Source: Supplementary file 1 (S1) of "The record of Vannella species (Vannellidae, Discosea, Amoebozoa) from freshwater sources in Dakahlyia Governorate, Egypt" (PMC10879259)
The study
The authors collected water monthly for a year at the inlets of five water treatment plants on the Damietta branch of the Nile and nearby canals, concentrated it by filtration and centrifugation, and described the Vannella amoebae they found from live phase-contrast microscopy and video.

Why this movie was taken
It is the record of the locomotive (crawling) form of the amoeba they call Vannella sp.1, one film being given for each of four species. A drop of concentrated sample was viewed live between slide and coverslip, with no stain or fluorescent marker and no experimental treatment. In this genus the crawling cell is generally flattened, with a clear frontal zone (hyaloplasm) and a granular part (granuloplasm). It is a single panel. No clock, scale bar or labels are visible in the frames supplied, and frame interval and magnification are not stated. The caption does not say which object in the field is the amoeba.

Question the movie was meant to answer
How does the locomotive form of Vannella sp.1 move over the glass, along what path and how fast, and what do its shape and size do meanwhile?

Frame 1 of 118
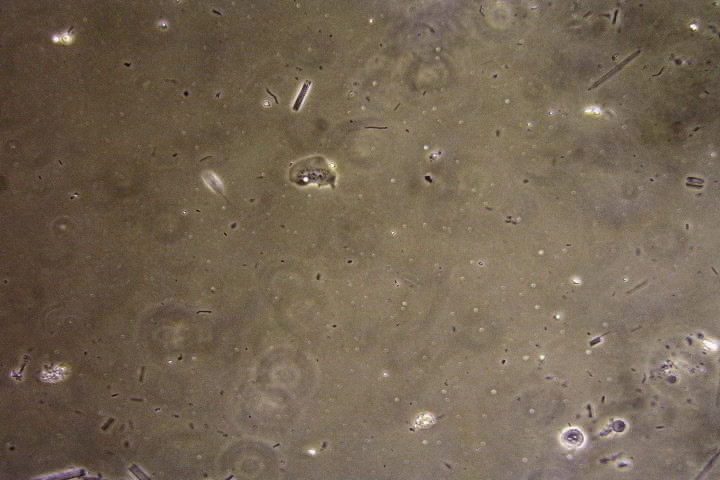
The likely subject is the flattened cell in the upper middle-left of the field, beside a short rod-shaped particle that is probably a diatom. It has the two-part build of a crawling *Vannella*: a thin, clear hyaloplasm fans out along one margin, while the opposite side holds a granuloplasm packed with dark grains. One round inclusion there is far brighter than the rest. It could be a food vacuole, stored material or the contractile vacuole that freshwater amoebae use to expel water; one frame cannot tell.

In amoebae of this type, actin assembly is thought to push the hyaloplasm forward as a broad sheet. Adhesion to the glass gives it purchase, and actomyosin contraction helps bring the granular body and rear along. The movie asks whether that cycle carries the cell steadily or in turns, and whether the fan keeps its outline. Without a scale or clock, speed can only be judged relative to body length and frame number.

The cell is already spread and polarized, not rounded or floating. Its clear margin and the small pointed projection on the granular side, possibly a trailing attachment, suggest an advance toward the clear side, but one frame cannot show motion.

The spindle-shaped cell nearby, drawn out into a fine thread, lacks this fan and is more probably a flagellate. Bacteria and detritus scattered around offer potential prey and stationary landmarks.

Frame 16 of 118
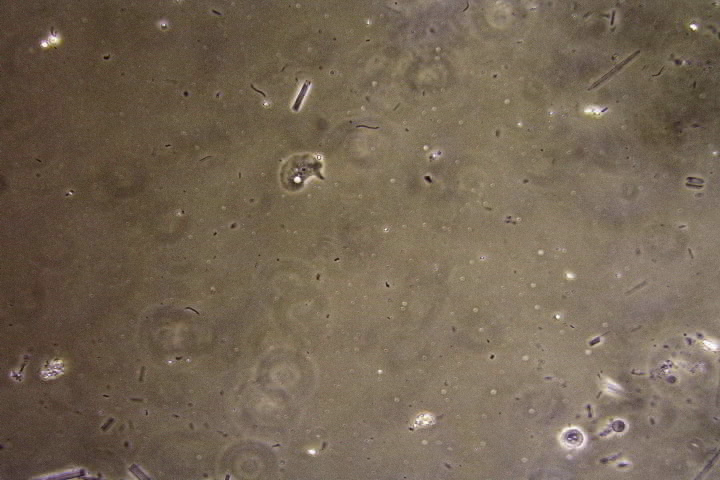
The amoeba is crawling and turning, led by the end opposite its pointed projection. Against the stationary rod-shaped particle, its body shifts only about a fifth of its length. The clear hyaloplasm now wraps the leading end and swells into a rounded lobe away from the rod, so advance is not simply toward the broad clear margin, as I first suggested.

As the lobe spreads, from about frame 9, the flank between it and the projection caves in, making the cell compact and kidney-shaped. Actin-driven spreading is probably concentrated at one part of the front, steering the cell. The rear is drawn in, probably by contraction and detachment. The projection stays at the rear, supporting its reading as a trailing attachment.

The bright round inclusion follows with the granuloplasm and swells steadily, its area growing by about 80%. Steady filling fits a contractile vacuole collecting water better than a fixed food particle, though a food vacuole taking up fluid remains possible.

The spindle-shaped cell crosses much of the field with its thread pointing ahead. This strengthens the flagellate identification and suggests a forward-directed flagellum pulls it, far faster than the amoeba crawls.

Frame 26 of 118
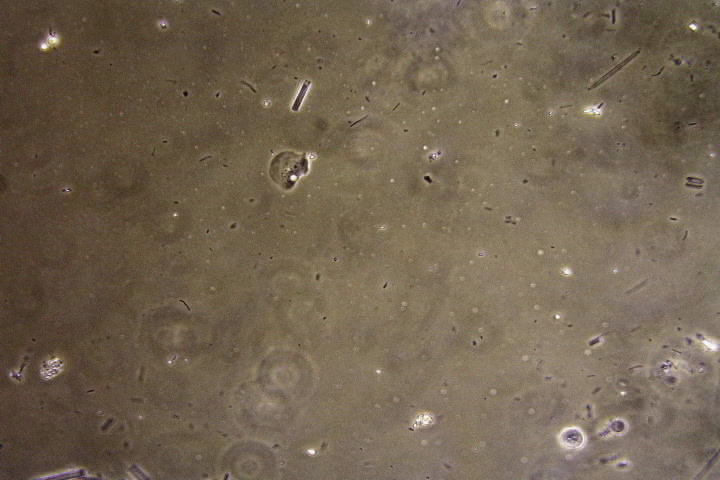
The amoeba has pulled in its rear and settled into the fan shape typical of a crawling *Vannella*. The pointed projection persists to about frame 21, then shortens and is absorbed by frame 26, while the concave flank beside it fills out. That supports a trailing attachment that let go, probably as adhesion weakened and cortical actomyosin contracted.

The leading margin keeps advancing away from the old projection, by roughly a quarter of a body length in these ten frames. The bright inclusion moves less, so a broad clear hyaloplasm now lies ahead of the granuloplasm, which is gathered against a blunter rear edge. Front spreading is therefore outrunning the granular body, as expected if actin assembly extends the sheet and the granular cytoplasm is brought along afterwards. A small refractile body at the rear margin travels with the cell, either stuck to its surface or inside it.

The fast-swimming flagellate leaves the field by about frame 21.

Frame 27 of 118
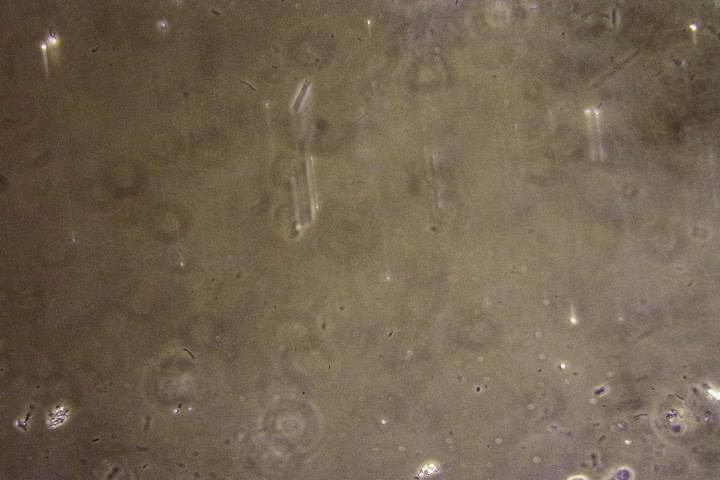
The amoeba shows no crawling step or change of shape that can be read here. The whole preparation was moved, most likely by the observer shifting the slide to follow the cell. Its bright inclusion and the small refractile body at its rear are displaced by about the same distance and in the same direction as detritus, bacteria and out-of-focus particles across the field. That is more than a body length in one frame, whereas the amoeba's front took about ten frames to gain a quarter of a length.

Because suspended and settled particles shift together, the drop moved with the glass. The cell's staying in register with them therefore does not test how firmly it is attached. The refractile body still accompanies the amoeba, but smearing hides the hyaloplasm, so whether the fan persists must wait for a sharper frame. The amoeba's path and speed should be measured against neighbouring particles, with this jump excluded.

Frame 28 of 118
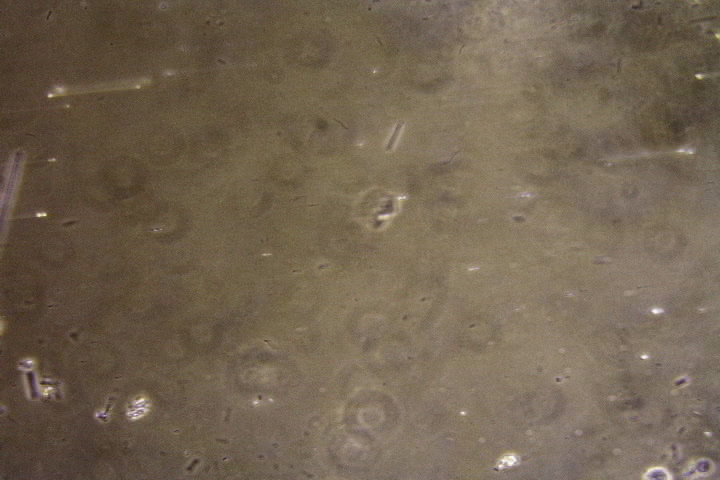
The amoeba still shows no resolvable crawling step. The observer is again moving the slide, now sideways, and the cell, the rod beside it and settled debris elsewhere all shift by about the same amount in the same direction. Most of the apparent travel is therefore carriage with the glass, and it should be left out of the path and speed as before.

With less smearing, the cell can be read again. It is still spread and polarized, with a thin, clear hyaloplasm curving around the side opposite the small refractile body, and the dark granuloplasm and its bright inclusions gathered toward that body. The flattened form has thus survived two abrupt displacements without visible rounding up. Its actin-supported front is probably still in place, although residual blur hides any fine change at the margin. The refractile body remains at the rear edge, which fits an attached or enclosed particle but does not distinguish the two.

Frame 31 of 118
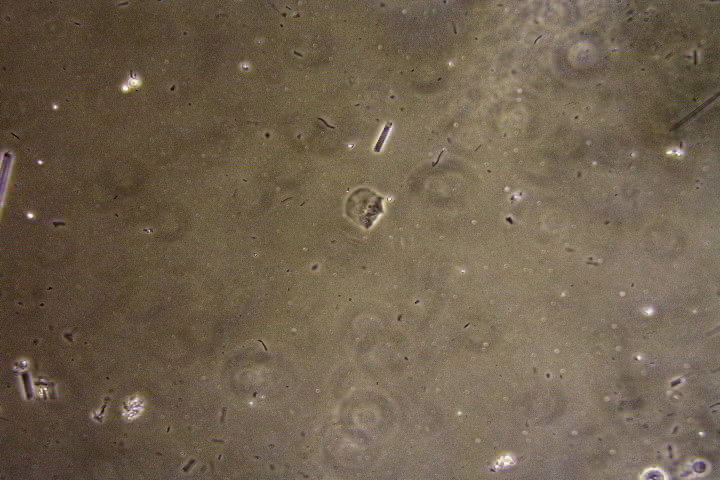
The amoeba has come through the slide movement still spread and polarized, with no crawling step that stands out over these three frames. The slide settles by about frame 29, and from then on the cell and the neighbouring rod keep almost the same spacing. At its earlier pace little advance would be expected in so short a time, so this does not show a pause.

The bright inclusion is still large at frame 29, small at 30 and gone at 31, although the rod is by then as sharp as before the slide moved. After its earlier swelling, such a quick loss beside the rear edge is what a contractile vacuole emptying through the membrane would look like. Focus was being readjusted at the same time, so a shift out of the focal plane cannot be excluded.

The fan persists: a broad, smoothly curved hyaloplasm faces away from the refractile body, while the granuloplasm is gathered against an angular rear edge. That contrast fits a front spread by actin and a rear under contractile tension, held at a few adhesion points, though neither is visible directly.

The refractile body lies just outside the rear outline, making surface attachment more likely than enclosure. The cell may be dragging it.

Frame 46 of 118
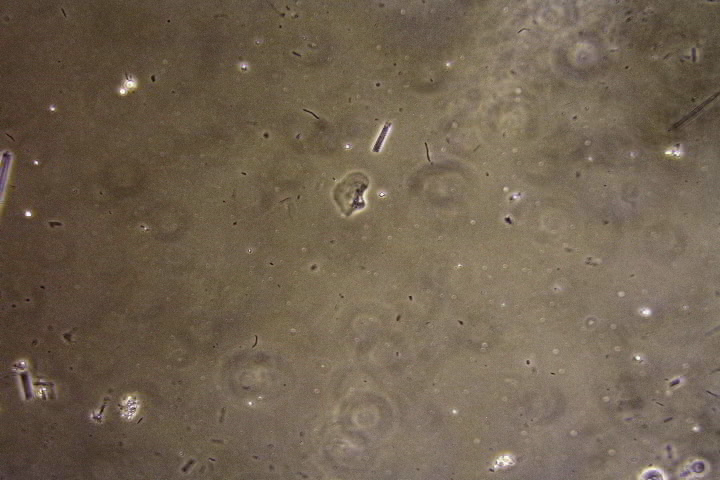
The amoeba is crawling again and has let go of the refractile body. It advances about a third of a body length past the rod in fifteen frames, close to its pace before the slide was moved, so the disturbance did not lastingly slow it.

The rear changes in sequence. Its angular corners smooth out by about frame 36 as a gap opens to the refractile body. The edge then flattens and, from about frame 40, caves in, leaving a crescent-shaped cell with a rounded lobe toward the rod and a tapered opposite corner. Probably the rear adhesions release, then cortical contraction draws the middle in while the corners lag or stay attached. The hyaloplasm keeps spreading around the convex front, and the lobe may begin a turn. The granuloplasm stays packed against the notch.

The refractile body slows to well under half its earlier rate once the gap opens, and then moves no faster than drifting particles. Before that it kept pace with the cell, roughly twice as fast as the drift, so the cell probably did drag it until it came loose.

No large bright inclusion returns with the steady focus at first. Small bright spots appear in the rear granuloplasm from about frame 40, consistent with a contractile vacuole starting to refill.

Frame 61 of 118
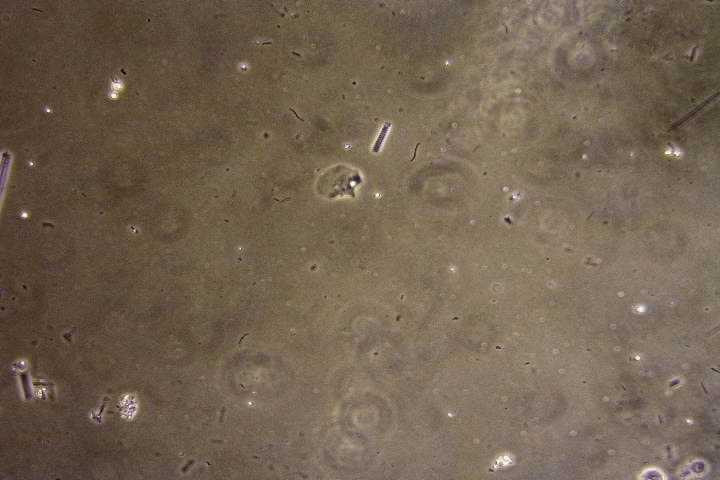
The amoeba has reshaped from a broad crescent into an oval drawn out along its path, mainly by pulling in one rear corner while the front spreads. Its leading margin gains about 0.4 of a body length relative to the stationary rod, close to the earlier pace. The tapered corner away from the rod shortens to a small point by about frame 53 and trails a fine thread around frames 57-59, like a strand stretched from a last attachment. Only small points with a shallow hollow between them remain by frame 61. Probably the last adhesions there gave way and cortical contraction drew the corner in.

The opposite corner, toward the rod, lags and becomes a pointed rear tip, perhaps the remaining attachment. It is not a new front, so my suggestion that this lobe might begin a turn was wrong.

The hyaloplasm still leads, with granuloplasm gathered toward the rear tip. There the small bright spots have given way, by about frame 52, to a single round bright vacuole that then keeps its place in the rear. This return after complete loss fits a contractile vacuole refilling. Loose particles drift in much the same direction, but the lagging tip and local corner retraction point to crawling rather than passive carriage.

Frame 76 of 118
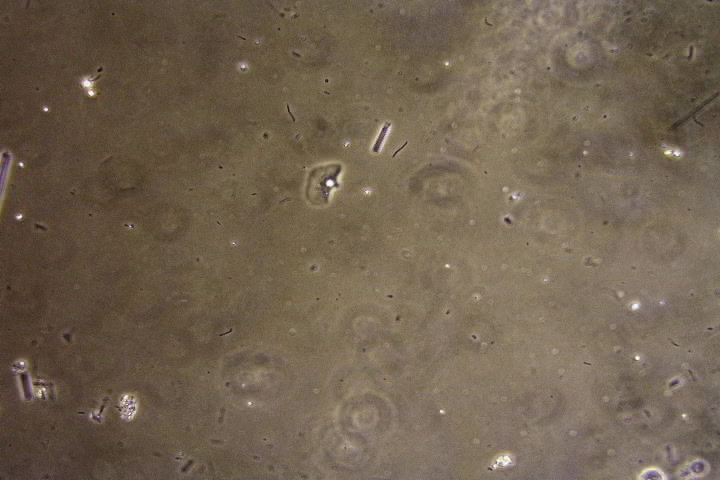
The amoeba is bringing its rear up under a slower front. Relative to the stationary rod, the leading margin gains about a quarter of a body length, less than before, and most of it after frame 66. The back and the bright vacuole advance more than half as far again. The pointed rear tip toward the rod is blunted by about frame 66, consistent with release of its suggested last attachment and cortical contraction.

The cell does not round up meanwhile. The shallow hollow in its rear flank, already present at frame 61, deepens from about frame 64 as the hyaloplasm spreads sideways away from the rod, giving a kidney shape. By frame 76 this has become a short, broad crescent across its path, with a trailing corner toward the rod and granuloplasm crowded against the notch. This suggests front extension and rear catch-up continue together, only loosely synchronized, rather than in separate steps.

The bright vacuole roughly doubles in area from frame 61 to 76 while staying close to the rear edge. Steady swelling at unchanged focus is what a filling contractile vacuole should do; brightening by focus would not explain it.

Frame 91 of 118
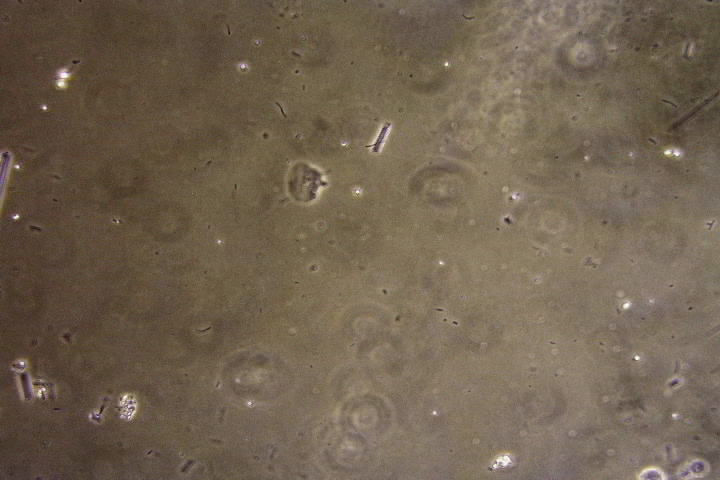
The amoeba's contractile vacuole has probably emptied. The bright round vacuole, near its full size since about frame 74, is still large at frame 83, smaller at 85 and gone at 86. The cell's outline, the rod and nearby particles stay equally sharp. A large vacuole lost in about three frames beside the rear membrane, after some thirty frames of swelling, fits discharge of water to the outside, although the expelled fluid cannot be seen. The previous loss was at frames 29-31, so one cycle takes about 55 frames. In *Dictyostelium*, too, the contractile vacuole sits at the rear of migrating cells and discharges there [PMC9344532].

Meanwhile the front advances again and the rear fills out, so the cell changes from a broad crescent to a compact, nearly round form. Its leading margin gains about 0.4 of a body length relative to the stationary rod, close to its earlier pace, so the slowing before was temporary. Loose particles drift the same way, but only about half as fast.

The notch persists to about frame 83, then shallows as the corner toward the rod is drawn in. A small nub beside the vacuole, present from about frame 76, becomes a central rear point, and a finer point marks the old corner by about frame 86. Both may be last adhesions stretched as the flanks contract. The granuloplasm spreads through more of the body. By frame 91 the front flank reaches a faint, dark, rod-shaped particle lying on the glass.

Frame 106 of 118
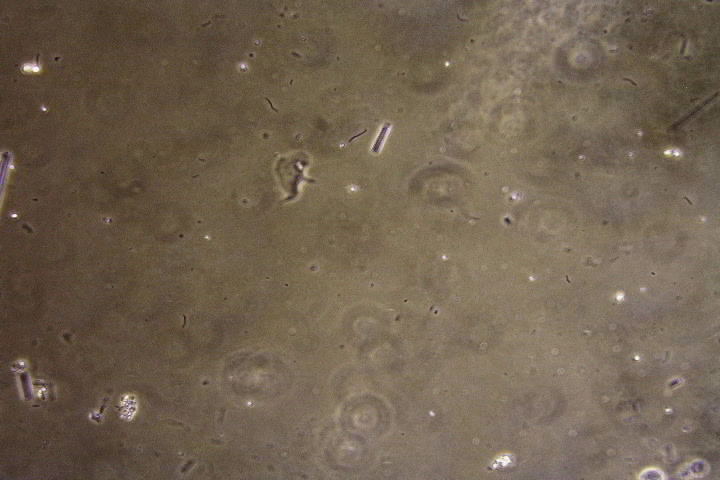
The amoeba is spreading its front again while its rear is drawn into two trailing points, turning the compact cell back into an asymmetric crescent. Its leading margin gains about a quarter of a body length on the stationary rod, and its edge also expands along the flank nearer the rod's level, so the advance is oblique.

The central rear point lengthens and moves forward with the cell. From about frame 96, the rear beside it hollows out, and by frame 99 the far corner is a tapered tail that stays nearly in place. Its tip coincides with the faint rod-shaped particle that lay on the glass before the cell arrived. Part of the apparent tail is therefore that particle, and the corner is probably stuck to it while cortical contraction pulls in the edge between. The particle may be a bacterium, but no engulfment is visible. The granuloplasm is squeezed into a narrow rear band behind a broad clear hyaloplasm, another round of front extension ahead of rear catch-up.

Small bright spots reappear in the rear granuloplasm and enlarge from about frame 99, as expected if the contractile vacuole is refilling, though the bright edge of the notch makes them hard to separate. Some loose particles drift as far or farther, so reshaping is stronger evidence of crawling than displacement here.

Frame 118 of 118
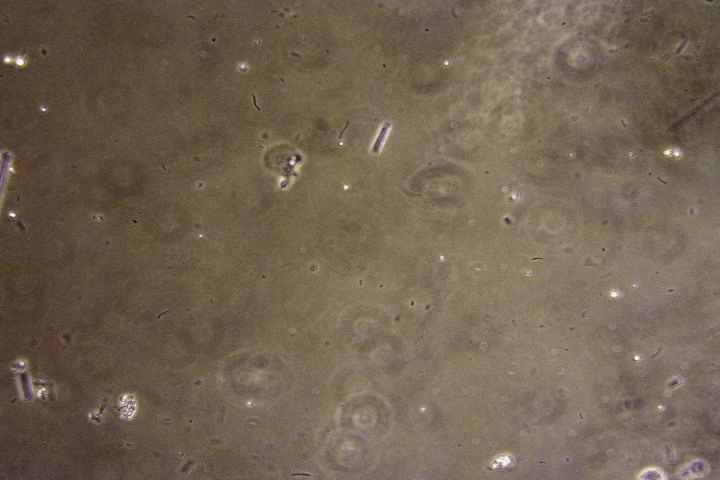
The amoeba is letting go at its rear and gathering it behind a front that is still spreading. Its leading margin gains about a quarter of a body length on the stationary rod, obliquely away from it. The central rear point shortens to a knob by about frame 108 and a small nub by 110, leaving the long far-corner tail as the main trailing attachment. That tail straightens by about frame 111, holds until about 114, then shortens and thickens into a bright-edged, beaded knob by frame 118. Probably its last adhesions failed and contraction piled the strand into a thicker mass. The rod-shaped particle at the tail's tip is no longer seen at its old place after about frame 112, so the cell may have pulled it along, and it may form part of the knob. The hyaloplasm now forms a rounded clear dome ahead of compact granuloplasm. Some loose particles drift similarly, so the tail's delayed retraction is the better sign of crawling.

Over the film, the cell travels roughly two and a half body lengths, excluding the slide shift. It advances fairly steadily, while its outline changes as the rear sticks and releases. Absolute speed and size cannot be read without a clock or scale.

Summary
The amoeba, presumed to be *Vannella* sp.1, crawls as a flattened cell. A thin hyaloplasm leads, probably extended by actin assembly, while the granuloplasm and an adhesive rear follow, probably through contraction and detachment. With no clock, times are frame numbers.

The front first swelled to one side (9–16), then the cell pulled in its rear point and became a fan (by 26). The observer moved the slide (27–28), yet the cell stayed spread and soon crawled at its former pace. It left a refractile body behind, probably dragged until about 36, and hollowed its rear into a crescent (40–46). It lengthened into an oval as one corner retracted (61), then hollowed again through a kidney shape (64–66) to a second crescent (76). This filled to a compact form (91), and a third crescent formed with a long tail, its tip at a rod-shaped particle on the glass (99–106). The tail shortened into a beaded knob behind a clear dome (114–118). Front advance was fairly steady, slowing around 61–66.

Meanwhile a bright round vacuole in the granuloplasm swelled and vanished twice (lost at 29–31 and 84–86), most probably a contractile vacuole filling and emptying.

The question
Partly answered. Judged against the stationary rod, the cell follows a nearly straight, slightly oblique path, clear side leading; early reshaping of its front causes little net turning (compare 1, 46, 76 and 118). It travels about 2.2–2.5 body lengths, roughly one per 50 frames, excluding the slide shift. Its outline passes among fan, crescent, oval and compact forms (26, 46, 61, 76, 91, 106), while its spread area, where the outline is clear, changes only slightly.

Speed per second and size in micrometres cannot be read. Loose particles drift the same way at about half the cell's pace, so some displacement may be passive. Species identity also cannot be confirmed here.

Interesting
1. The bright vacuole grows over about 25–30 frames, disappears within about three, and re-forms from small spots, with about 55 frames between losses. This fits a contractile vacuole discharging at the rear; in the companion film of *Vannella* sp.2 a similar rear vacuole vanishes between one frame and the next, leaving smaller ones. In *Dictyostelium* the organelle also sits at the rear of migrating cells [PMC9344532]. Fairly confident for the second loss, less for the first, which coincides with refocusing. Test with timed films at different water osmolarities, where dilution should shorten the cycle.

2. The rear hollows at about frames 9, 40, 64 and 96 while the front keeps moving. This could reflect repeated adhesion, tension and release, but the notch never fully closes between 40 and 83, so a regular rhythm is not established. Low confidence in any period. Test with longer timed films, interference reflection microscopy for adhesion, and actin or myosin inhibitors.

3. The amoeba travels in much the same direction as drifting particles, though about twice as fast. Flow might push it or bias its steering, or the match may be chance. A small dark speck keeps its place at the front flank throughout, moving forward with the cell, so any surface it is attached to there is not swept to the rear. Low confidence about flow, although local rear retraction shows active crawling. Test in a flow chamber, reversing the current, with beads on the cell surface.

